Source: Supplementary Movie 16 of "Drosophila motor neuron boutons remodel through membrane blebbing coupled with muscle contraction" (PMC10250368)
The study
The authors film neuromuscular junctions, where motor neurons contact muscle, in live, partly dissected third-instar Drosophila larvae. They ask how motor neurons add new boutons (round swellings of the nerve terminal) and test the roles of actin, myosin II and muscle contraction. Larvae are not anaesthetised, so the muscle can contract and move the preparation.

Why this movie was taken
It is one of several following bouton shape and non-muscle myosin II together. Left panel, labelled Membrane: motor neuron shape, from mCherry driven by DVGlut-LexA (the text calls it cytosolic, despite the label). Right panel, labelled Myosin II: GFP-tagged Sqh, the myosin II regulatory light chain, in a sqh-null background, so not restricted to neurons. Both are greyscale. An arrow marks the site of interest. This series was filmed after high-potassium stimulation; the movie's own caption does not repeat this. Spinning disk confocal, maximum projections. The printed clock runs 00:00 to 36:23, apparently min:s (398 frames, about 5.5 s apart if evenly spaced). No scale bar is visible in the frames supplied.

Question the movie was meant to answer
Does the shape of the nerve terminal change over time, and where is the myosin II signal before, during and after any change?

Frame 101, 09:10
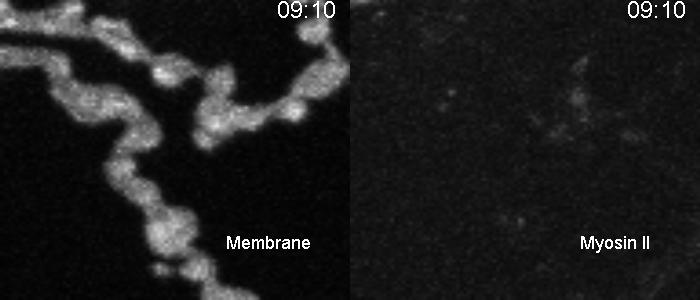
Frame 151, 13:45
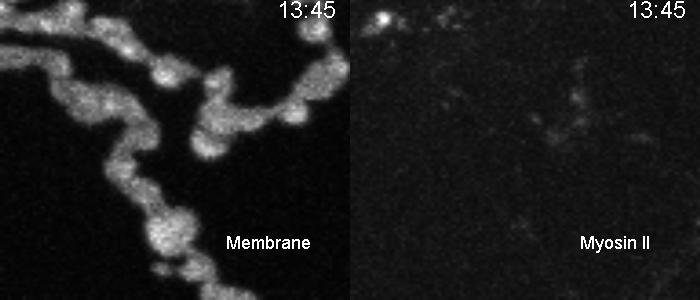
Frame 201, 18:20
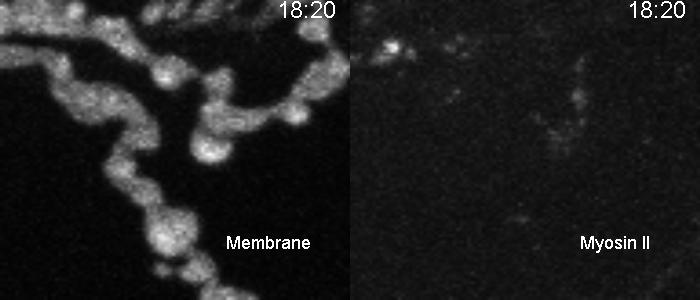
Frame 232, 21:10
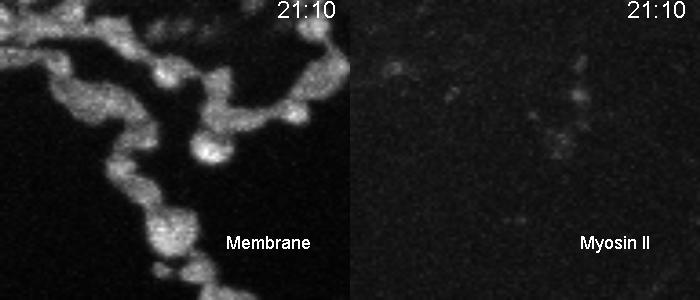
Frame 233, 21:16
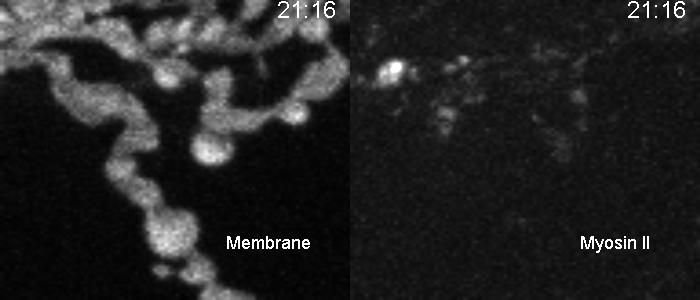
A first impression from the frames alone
Myosin II appears to move from parent to bud while the bud is already expanding. The Sqh-GFP spot near the parent's lower edge dims while an arc toward the groove brightens and then fades, and signal inside the bud rises. The rise lags the first bulge by many minutes and is kept after growth slows. Known biology: in blebs, myosin II often re-enters late, when a cortex is rebuilt, and then drives retraction. Here it enters and the bud does not retract, which is unusual for a bleb. Inference: myosin II may stabilize the new bouton's cortex rather than retract it. Local assembly and disassembly, or adjacent muscle, could look the same.

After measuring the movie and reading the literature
Late myosin rise in one growing nerve bud
In one bouton filmed once, a motor protein, myosin II, brightens inside a new nerve swelling minutes after it starts to bulge and the swelling does not shrink; the paper already reports this, and the order of events argues against one visible parent spot being the source.

What cannot be tested comes first. The movie has no label restricted to the neuron, no tracking of parent myosin and no inhibitor, so the source of the bud's myosin and any stabilising role are inference. Everything below is one bouton in one movie.

A new bouton bulges from the lower left of a parent bouton. The reader said that between frames 148 and 201 myosin at the parent's lower edge dims, a groove arc brightens and partly fades, and the bud fills, late and without retracting. That is in the pixels. The spot halves (31.8 to 15.3), the arc doubles (9.1 to 20.6) and the bud more than doubles (5.3 to 12.6), while a neighbouring spot and bouton stay level. The direction of change survives every choice of region and background tried. The bud outline appears around frames 46-61 but its main myosin step is at 153, and the bud goes on enlarging slowly.

The causal reading is weaker. If the spot fed the bud, the spot should fall first. Instead the bud steps at about 153 and the spot falls at about 161; bud-before-spot holds in 95-98% of region pairs. The arc usually follows (about 170), but spot-before-arc holds in only 75-80%. The spot stretches into puncta joining the arc, so those two may be one structure rearranging.

Several measurements cut against a tidy story. The spot loss falls on a muscle twitch at frame 160 and the bud step follows one at 149, although twitches are frequent (six in 94 frames). Myosin II lies on both sides of this synapse. Part of the bud's rise may be thickness: GFP per mCherry nearly doubles in a fixed mask but rises little in a growing one. GFP background jumps at frame 301, so the last quarter cannot show that myosin keeps rising.

Neither of two other myosin movies repeats it: Movie 15's bud expands with flat GFP, and in Movie 17 myosin gathers as the bouton shrinks. The paper's 92 boutons show no significant mean change.

The finding is not new. The caption, the text and Supplementary Fig. 17 report this very event as flow into the growing bouton. Non-retraction is also ordinary: the paper shows it, a bleb review describes it, and zebrafish stable blebs do it with high cortical myosin. What is left is a caution, from one bouton, that the visible parent spot is an unlikely source of the bud's main gain.

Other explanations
1. Visible lower-edge spot flows through the arc into the bud: about 10%. For: after frame 161, spot loss and arc gain are adjacent and the local total is nearly steady (24.3k to 23.2k); spot precedes arc in 75-80% of region pairs. Against: the bud's step comes first in 95-98% of pairs. A small later contribution to the slow creep (about 11 to 20) is not excluded.
2. Muscle or overlying Sqh, or a twitch-linked shift: about 22%. For: the spot loss falls on the twitch at frame 160, the bud step follows the twitch at 149, and a nearby muscle streak fades 16.0 to 9.9. Against: 6 twitches in 94 frames make coincidence easy, 5 of 6 do little to the spot, the spot does not recover as the muscle region dims, and bud GFP stays within the mCherry outline.
3. Thickness of the bud in a projection alone: about 8%. For: in the growing mask GFP/mCherry rises only from about 6 to about 8. Against: in the fixed mask it nearly doubles, 3.6 to 6.9.
4. Bleed-through, drift or display scaling: not supported for frames 148-201 (flat lower bouton, drift 0.1 px or less, background 18.9-19.4). Not excluded after frame 301.

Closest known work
Nearest: PMC10250368 (opened), the source: same event, late entry, same stabilisation idea. Left as new: only the bud, spot, arc order in one bouton, and the frame-301 brightness step.
PMC3989058 (opened), bleb review: a growing bleb lacks F-actin, a cortex assembles and may stall it, its contraction can drive retraction, and in migrating cells blebs are often stabilised without significant retraction. Different cell type.
PMC4328143 (opened), zebrafish stable-bleb cells: high cortical myosin II and blebs that fail to retract, with flow from bleb toward cell body, opposite to the direction claimed here.
PMC2853426 (opened): myosin II is pre- and postsynaptic at this junction; the passages read do not treat bouton growth.

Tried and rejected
- First bud mask included the lower neuron branch (tip at y=299); discarded.
- Fixed regions before about frame 120 are biased by up to 10 px of local motion and growth; order tests used frames 127-205.
- The split at y=127 suggested conservation, but a spot crossing the line would give that; replaced.
- 'Bud signal keeps rising to the end': rejected. After frame 301 raw bud GFP is 19.7-26.9; divided by about 1.65-1.7 it is flat or lower than before.
- 'Bud rise is mostly thickness': weakened by the fixed-mask ratio.
- Full three-step order: narrowed, because spot-before-arc holds in only 75-80% of region pairs.
- Movie 17 after frame 161: segmentation failed; not used.
- The original bleb-cortex paper was not found by search.

